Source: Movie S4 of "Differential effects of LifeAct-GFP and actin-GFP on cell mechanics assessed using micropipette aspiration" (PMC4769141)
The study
The authors compare two ways of labelling actin in live cells, LifeAct-GFP and actin-GFP, and test whether either label changes how cells respond mechanically. Detached, rounded cells in suspension are partly sucked into a glass micropipette (inner diameter 7-8 µm).

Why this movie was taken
It shows one LifeAct-GFP-positive cell during aspiration, most likely an undifferentiated human mesenchymal stem cell (the caption does not name the cell type). LifeAct-GFP (green) is a small peptide that binds filamentous actin (F-actin), introduced by adenovirus two days earlier. Single confocal fluorescence panel; the pipette and plasma membrane are not labelled. In the protocol a 50 Pa tare pressure attaches the cell, then a 0.76 kPa suction step is applied at 0.38 kPa/s and held for about 3 min, with images every 2 s. The timing of this file is not stated and no clock is visible in the frames supplied. The caption gives a 10 µm scale bar, not visible in those frames.

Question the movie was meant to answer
How do cell shape and the distribution of labelled F-actin change, if at all, during aspiration?

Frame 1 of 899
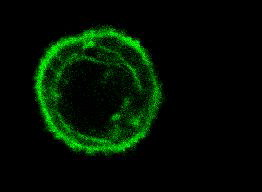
The cell, probably a mesenchymal stem cell, has lost its adhesions and rounded up, so its actin is now organised mainly as a cortex rather than as the stress fibres such cells typically build when spread. In rounded cells generally, this thin F-actin network is crosslinked, contracted by myosin II and tethered to the plasma membrane by linkers such as ezrin; its tension resists deformation, while filament turnover lets it flow and repair over seconds to minutes. Suction will test that shell: the cortex can stretch, flow, tear from the membrane or rebuild, and LifeAct-GFP reports where F-actin remains.

At present the cortex is continuous, with LifeAct-GFP forming a nearly circular rim that is somewhat uneven in brightness. A fainter, incomplete inner shell surrounds a large dark region, most likely the nucleus with perinuclear F-actin, though no nuclear marker confirms this. A few bright cytoplasmic clumps may be actin left from dismantled adhesions and fibres, or endocytic or membrane-fold actin.

The cell has no aspirated projection yet. Its flank facing the empty field is slightly pointed and dimmer, perhaps where the unlabelled pipette holds it under tare pressure, but one frame cannot establish this. It therefore serves as the near-undeformed baseline.

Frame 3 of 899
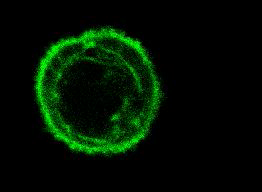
The cell is still holding its rounded, near-undeformed shape: the F-actin cortex remains a closed rim and no projection has formed. Any suction acting now is therefore probably no more than the cortex can balance with its own tension, as expected under the tare pressure, though the pressure cannot be read from these frames.

The inner F-actin arcs and the bright clumps keep their places relative to the rim, so they look like lasting structures rather than noise, probably held in the cytoplasmic network. The cortex beside the clump nearest the rim looks slightly more notched, and the outline a little rougher, but these differences are too small to call contraction or blebbing. The flank facing the empty field stays dimmer and faintly pointed, which fits pipette contact there but does not prove it.

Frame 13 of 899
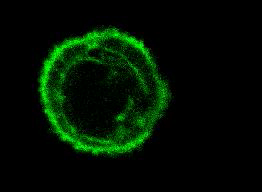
The cell is now starting to yield to suction. Its flank toward the empty field has become a shallow dome with shoulders on either side, about a third of the cell's width, as expected if the unlabelled pipette mouth lies there. The rear and inner clumps have shifted the same way, but the dome's tip has advanced about twice as far, so local deformation adds to bulk movement, probably as suction pulls the cell onto the mouth.

LifeAct-GFP still follows the dome, suggesting that the cortex is bending and stretching with the membrane rather than tearing away as a bleb. Its signal there is broad and dimmer than at the rear; it was already dim, so new thinning is not established, and oblique curvature could contribute. The nearest inner arc appears straighter, perhaps pulled toward the mouth.

The whole change falls between two consecutive images. The two before it were separate scans with no measurable deformation, so the onset is abrupt, as expected if the suction step starts about here, although pressure is not shown.

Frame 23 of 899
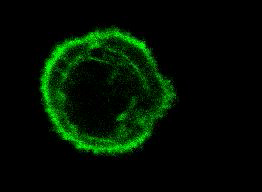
The cell is being drawn further into the pipette mouth, and this step is mostly local deformation. The dome's tip has advanced several times farther than the rear cortex, while the shoulders have become sharper and slightly concave, as expected where cortex bends over a glass rim.

LifeAct-GFP still follows the dome as a dim, broad band, so F-actin is travelling with the advancing surface; there is no sign of an actin-free bleb, although membrane beyond the label would be unseen. The far end of the nearest inner arc barely advances, widening its gap from the dome cortex. Cytoplasm is therefore probably entering first, while the perinuclear shell, and perhaps the nucleus, lags. The lower inner streak shifts slightly toward the mouth and its neighbouring clump looks elongated, which could reflect internal strain or a change of focal plane.

Images again repeat between steps. If 899 frames span about 3 min at 2 s per image, each lasts roughly ten frames, making this a change over about 2 s, probably early elastic yielding rather than slow remodelling.

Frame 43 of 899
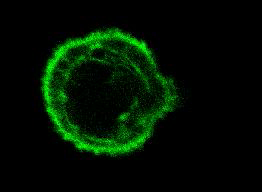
The cell keeps creeping into the pipette mouth, but its dense cortex now advances little and mostly with the cell body. Over two image updates, the rear cortex, the inner clumps and the end of the nearest inner arc all shift toward the mouth by similar small amounts, about 0.1 µm, and the dome's dense band moves only slightly more. The dome's faint outer fringe advances roughly four times as far as the rear. The perinuclear shell is therefore no longer clearly falling behind the rest of the body, and the gap ahead of it has stopped widening noticeably.

At the dome, LifeAct-GFP has become more graded: a distinct inner band continues from the shoulders, with a fainter, ragged fringe beyond it. The leading F-actin may be stretching and thinning, or the membrane may be starting to part from the cortex, with the fringe being sparse filaments or unbound probe. An obliquely cut dome could look similar, so detachment is not established. The rear cortex remains continuous and bright, with no visible redistribution of actin there.

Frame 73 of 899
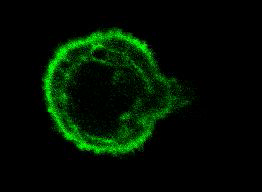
The cell's leading surface is now advancing ahead of its denser cortex. Over about three image updates, the weakly labelled front lengthens stepwise into a ragged cone, while the inner F-actin band near the presumed pipette mouth advances much less and grows fainter. The rear cortex and inner arc creep only slightly toward the mouth, so bulk movement explains little of this extension.

The growing separation strengthens the possibility that membrane is peeling from the cortex and bulging like a bleb, with the dim front containing sparse filaments or diffusing LifeAct-GFP. Stretching and dilution of a still-attached cortex remain possible: label extends along the cone's sides, especially the lower one, and the true membrane tip is unseen.

Away from the mouth, the cortex stays continuous, with no clear F-actin recruitment to the front. A small dark compartment, perhaps a vacuole, has a sharper actin-labelled rim, while the lower clump dims; slight focal drift could explain both.

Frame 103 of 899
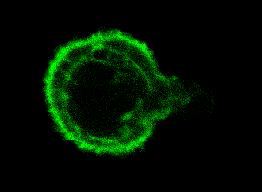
The cell's leading surface is pulling away from most of its F-actin. A very faint, blunter lobe has extended beyond the ragged cone, while the brighter actin in the cone has hardly advanced and the rear cortex has crept only slightly. The lobe seems to lengthen mainly over the first two image updates and then slow, though its edge is close to the detection limit.

This favours a bleb-like bulge: membrane probably separates from the cortex and cytoplasm fills it, carrying unbound LifeAct-GFP or sparse filaments. Other mesenchymal stem cells aspirated at the same pressure step also show membrane leaving the cortex and moving ahead (PMC4255193). The faint trace along the lobe's far end could be label near the membrane or a little cortical actin, so extreme stretching remains possible.

Behind the lobe, the F-actin band across the mouth has dimmed slightly more but holds its place between denser cortex at the shoulders, so the original cortex is thinned rather than lost. The perinuclear arc remains outside the mouth, so the probable nucleus has not entered. Away from the mouth, the cortex stays continuous, and no clear rebuilding of actin is visible at the front.

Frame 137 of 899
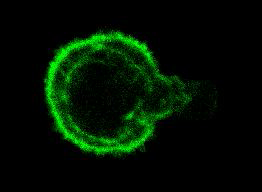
The cell's bleb-like lobe has nearly stopped racing ahead: over about three image updates its far end creeps forward only slightly, and the actin cone behind it hardly moves. Suction is probably now closer to balance with membrane tension, viscous resistance and the remaining cortex.

The gap between lobe end and cone persists, which supports membrane separation over uniform stretching. LifeAct-GFP now outlines the cone more clearly from both shoulders to its tip, around a darker interior, so much of the old cortex may survive as a stretched, detached sheet. The trace at the lobe's far end also looks somewhat more continuous. In other blebs, actin reassembles beneath bare membrane within tens of seconds, so this could be early rebuilding, but it is too faint to separate from unbound probe near the membrane.

The perinuclear arc stays outside the mouth and the rear cortex remains intact. Fading of the arc and the vacuole-like rim is probably focal drift.

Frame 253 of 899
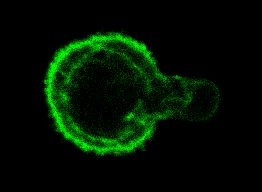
The cell is probably rebuilding a cortex beneath the membrane of its bleb-like lobe. Over roughly a dozen image updates, about 23 s on the assumed timing, LifeAct-GFP goes from a faint trace at the lobe's far end to a thin, nearly continuous rim that rounds the tip and runs back along both sides. The rim is now brighter than the lobe's interior, which weakens my earlier alternative of unbound probe, since that should fill the lobe's cytoplasm. In other blebs, actin nucleates under bare membrane, then crosslinkers and myosin II join; those proteins are unlabelled here.

The lobe's end barely advances, so the new shell may help resist suction, although the advance slowed before the rim was clear. There is no retraction to indicate contraction.

The old cortex persists as an arc inside the lobe, supporting separation from the membrane, with no clear sign yet of its disassembly. The main-body cortex and perinuclear shell remain largely in place outside the presumed mouth.

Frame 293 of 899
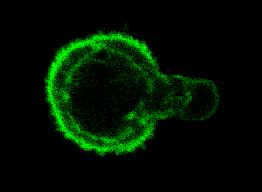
The cell is consolidating the new cortex in its bleb-like lobe. Over about four image updates, roughly 8 s on the assumed timing, the lobe's LifeAct-GFP rim brightens by about a quarter and becomes more continuous, mainly around the tip and the adjoining upper side. It remains far weaker than the main-body cortex, so F-actin is probably still accumulating.

The lobe's end holds position, so suction and resistance are nearly balanced; the thin shell may contribute, but there is no clear retraction to show that it is contracting.

Inside the lobe, the old cortex still marks the separation site. Its lower limb flickers between a curved line and streaks, but its tip and lower limb keep their brightness. In other blebs, the stranded cortex breaks down as new actin forms under the membrane (for example in Dictyostelium, PMC12699424); no such loss is visible here yet. The rear cortex and perinuclear shell show no change beyond flicker or slight creep, giving no sign of a cell-wide actin response.

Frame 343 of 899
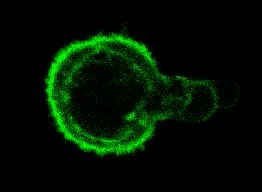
The cell has blebbed a second time: membrane has probably parted from the cortex it had just built. A very faint, narrower lobe appears beyond the first lobe's tip, mainly beyond its upper part. It reaches close to its present length within the first one or two image updates of this interval, at about 60-62 s on the assumed timing, then stalls, and a weak LifeAct-GFP outline is now visible at its far end.

The first lobe's F-actin rim stays as a partition between the two lobes. It settles back by about 0.2 µm and brightens by about a third, so filaments keep accumulating in a shell that has lost part of its membrane. This fits a rebuilt cortex stiff enough to hold its shape, with weak membrane attachment giving way under suction. Cytoplasm probably filled the new lobe through the porous network or a local tear, though no gap is resolved. The balance I inferred earlier was therefore only temporary.

The oldest cortical arc is still visible and nearly as bright as before. The main-body cortex and perinuclear shell show little beyond flicker.

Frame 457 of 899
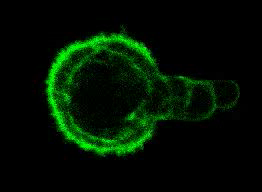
The cell repeats its repair, assembling a third F-actin shell beneath the membrane of the second lobe. Over about 11 image updates, roughly 23 s on the assumed timing, LifeAct-GFP goes from a barely detectable trace to a thin, nearly continuous rim around the lobe. It becomes distinct within the first several updates, a pace similar to that in the first lobe. The lobe's end holds its position throughout, having stalled before the rim was clear, so the new actin probably reinforces a balance already reached rather than stopping the advance.

The first lobe's rim also brightens by about a fifth and still forms the partition, so a cortex that has lost its membrane can persist here for tens of seconds. It creeps back by only about 0.2 µm, too little to call contraction. The oldest arc keeps its front segment, which straightens without fading clearly, while its lower limb becomes hazier. The main-body cortex and perinuclear shell show only flicker, so the visible rebuilding remains local.

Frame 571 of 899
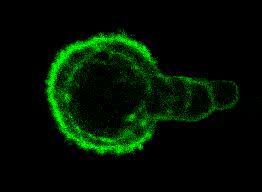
The cell's aspirated part may be starting to contract, after two rounds of blebbing and cortex repair. Over about 23 s on the assumed timing, the first lobe's F-actin partition creeps back toward the body by about 0.3 µm, somewhat faster in the later half, while the second lobe's end retreats only about 0.1 µm and becomes blunter. The rear cortex stays put, so the whole cell has not shifted. Myosin II is known to contract newly assembled bleb cortex in other cells and is a reasonable candidate here, but a small pressure drop or focal drift could also explain so slight a change.

LifeAct-GFP along the first lobe's lower side rises by about half, and the second lobe's rim also becomes somewhat clearer, suggesting continued F-actin assembly or crosslinking. The tip of the oldest arc loses more than a quarter of its signal and becomes a speckled line, consistent with slow disassembly of stranded cortex. No third bleb appears, and the main-body cortex and perinuclear shell show only flicker.

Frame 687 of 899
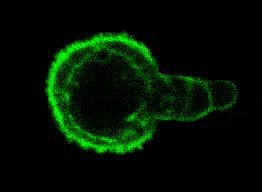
The cell's aspirated part is now shortening measurably while its side cortex strengthens. Over about 11 image updates, roughly 23 s on the assumed timing, the first lobe's F-actin partition moves back by about 0.4 µm and the second lobe's end by about 0.3 µm, while the rear cortex stays put. Both lobes retreating together, faster than before, supports contraction, probably by myosin II, though a small pressure change remains possible.

LifeAct-GFP along the first lobe's lower side rises by about a third as that shoulder straightens into a taper, while the partition only holds its brightness. The second lobe keeps a thin rim, clearer below than above. Continued assembly, crosslinking or compaction of filaments could explain this. No new bleb appears, so the repaired cortex and membrane can together hold the load.

The partition has now outlasted its loss of membrane by more than a minute, perhaps because its edges remain anchored to the side cortex. The oldest arc is fainter but traceable, consistent with slow disassembly. The main-body cortex and perinuclear shell show only flicker.

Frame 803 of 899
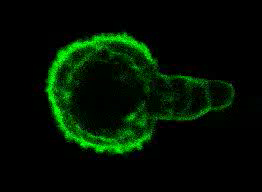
The cell keeps drawing its aspirated part back while F-actin builds up along the outermost membrane. Over roughly 23 s on the assumed timing, LifeAct-GFP around the second lobe's tip brightens by about a quarter and forms a more continuous rim that runs smoothly into the first lobe's sides, whose lower cortex also strengthens. The partition looks grainier in single images but remains a continuous curve of nearly the same brightness, so the stranded shell still stands alongside the outer rim.

The second lobe's end creeps steadily back by about 0.35 µm, and the partition by slightly less, while the rear cortex stays put. Sustained retraction alongside a thickening rim strengthens the case for contraction, probably by unlabelled myosin II, although falling pressure is not excluded.

The oldest arc is now mostly haze. The main-body cortex shows no loss of signal, so bleaching does not explain that fading, and the side cortex beside it stays sharp, which argues against defocus; disassembly is more likely. The main-body cortex and perinuclear shell only flicker.

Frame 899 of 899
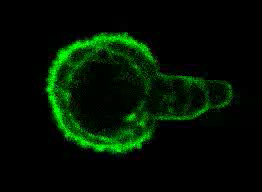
The cell ends the recording slowly drawing its aspirated part back, with repaired F-actin shells supporting both lobes. Over roughly 19 s on the assumed timing, the second lobe's end retreats about a third of a micron and the partition about 0.2 µm, while the rear cortex stays put. Repeated slow retraction fits contraction of the rebuilt cortex, probably by myosin II, though falling pressure is not excluded.

The second lobe's LifeAct-GFP rim brightens by a further fifth and now nearly matches the partition, which remains a continuous curve, so the two shells probably share the load. Stranded cortex meets different fates here: the partition persists, perhaps because it is joined to the strengthening side cortex, while the oldest arc is only faintly traceable.

The perinuclear shell, and probably the nucleus, never entered the mouth, and the main-body cortex only flickers. Redistribution of F-actin thus stayed mostly local: membrane separated twice, and actin reassembled beneath it each time.

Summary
The rounded cell resists suction with a contractile F-actin cortex tied to its membrane. When the ties fail, membrane can bulge as a bleb until actin reassembles beneath it. Times assume one new image every 2 s, which gives about 3 min.

By about 4-10 s (frames 13-43), the cortex bent into the presumed pipette mouth with the membrane. By about 15-20 s (frames 73-103), the front outran most of its F-actin, probably as membrane detached. A new LifeAct-GFP rim lined this lobe by about 50 s (frame 253). At about 60 s (frames 303-313), a second, narrower lobe formed beyond it within a few seconds. It had its own rim by about 91 s (frame 457), while the first rim remained as a partition. The partition crept back from about 60 s and the second lobe's end from about 100 s, reaching roughly 1.5 µm and 1 µm by the end, probably through myosin II contraction, though falling pressure is possible. The perinuclear shell, and probably the nucleus, stayed outside the mouth.

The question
The cell changes from nearly round to a body with a two-lobed projection, and its F-actin distribution changes mainly locally. Labelled cortex first deforms with the membrane (frames 13-43), then is left behind as a dim lobe advances (73-103). F-actin rims appear around the first lobe (137-293) and then the second (343-457), leaving older shells inside. The side cortex of the projection then strengthens several-fold by frame 899, whereas the rear cortex brightens only about a tenth and is never depleted. The oldest stranded arc keeps its signal until about frame 457 and then loses about half of it or more.

The movie answers clearly for shape and visible redistribution, but only partly for mechanism: membrane, pressure and myosin are unseen. One LifeAct-GFP cell cannot show whether the label alters mechanics.

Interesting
First, stranded cortices have different fates. The partition keeps its brightness for nearly two minutes after losing its membrane (frames 313-899), while the older arc fades between frames 457 and 803 without any dimming of the body cortex. Anchorage to the strengthening side cortex, or continued load, may protect the partition. The difference is fairly certain; its cause is not, and LifeAct itself might stabilise filaments. Photobleaching recovery, a membrane dye and comparison with actin-GFP would test this.

Second, the second lobe is narrower than the first and emerges off-centre (frames 303-457). Membrane attachment may have failed at one weak patch of the new cortex. In mesenchymal stem cells, active ezrin raises the pressure needed for detachment (PMC4255193). I am moderately sure; labelling ezrin and membrane in such cells could show whether attachment sets the site.

Third, the projection shortens, probably under continued suction, while its rims strengthen (frames 457-899). Only about 8-10% of cells aspirated this way shortened in the last minute (PMC4255193), so this response is uncommon. Rebuilt cortex may pull against the load. Shortening is clear, active contraction only plausible; recording pressure, imaging myosin II and inhibiting it (for example with para-nitroblebbistatin, which tolerates blue excitation) would separate contraction from pressure loss.

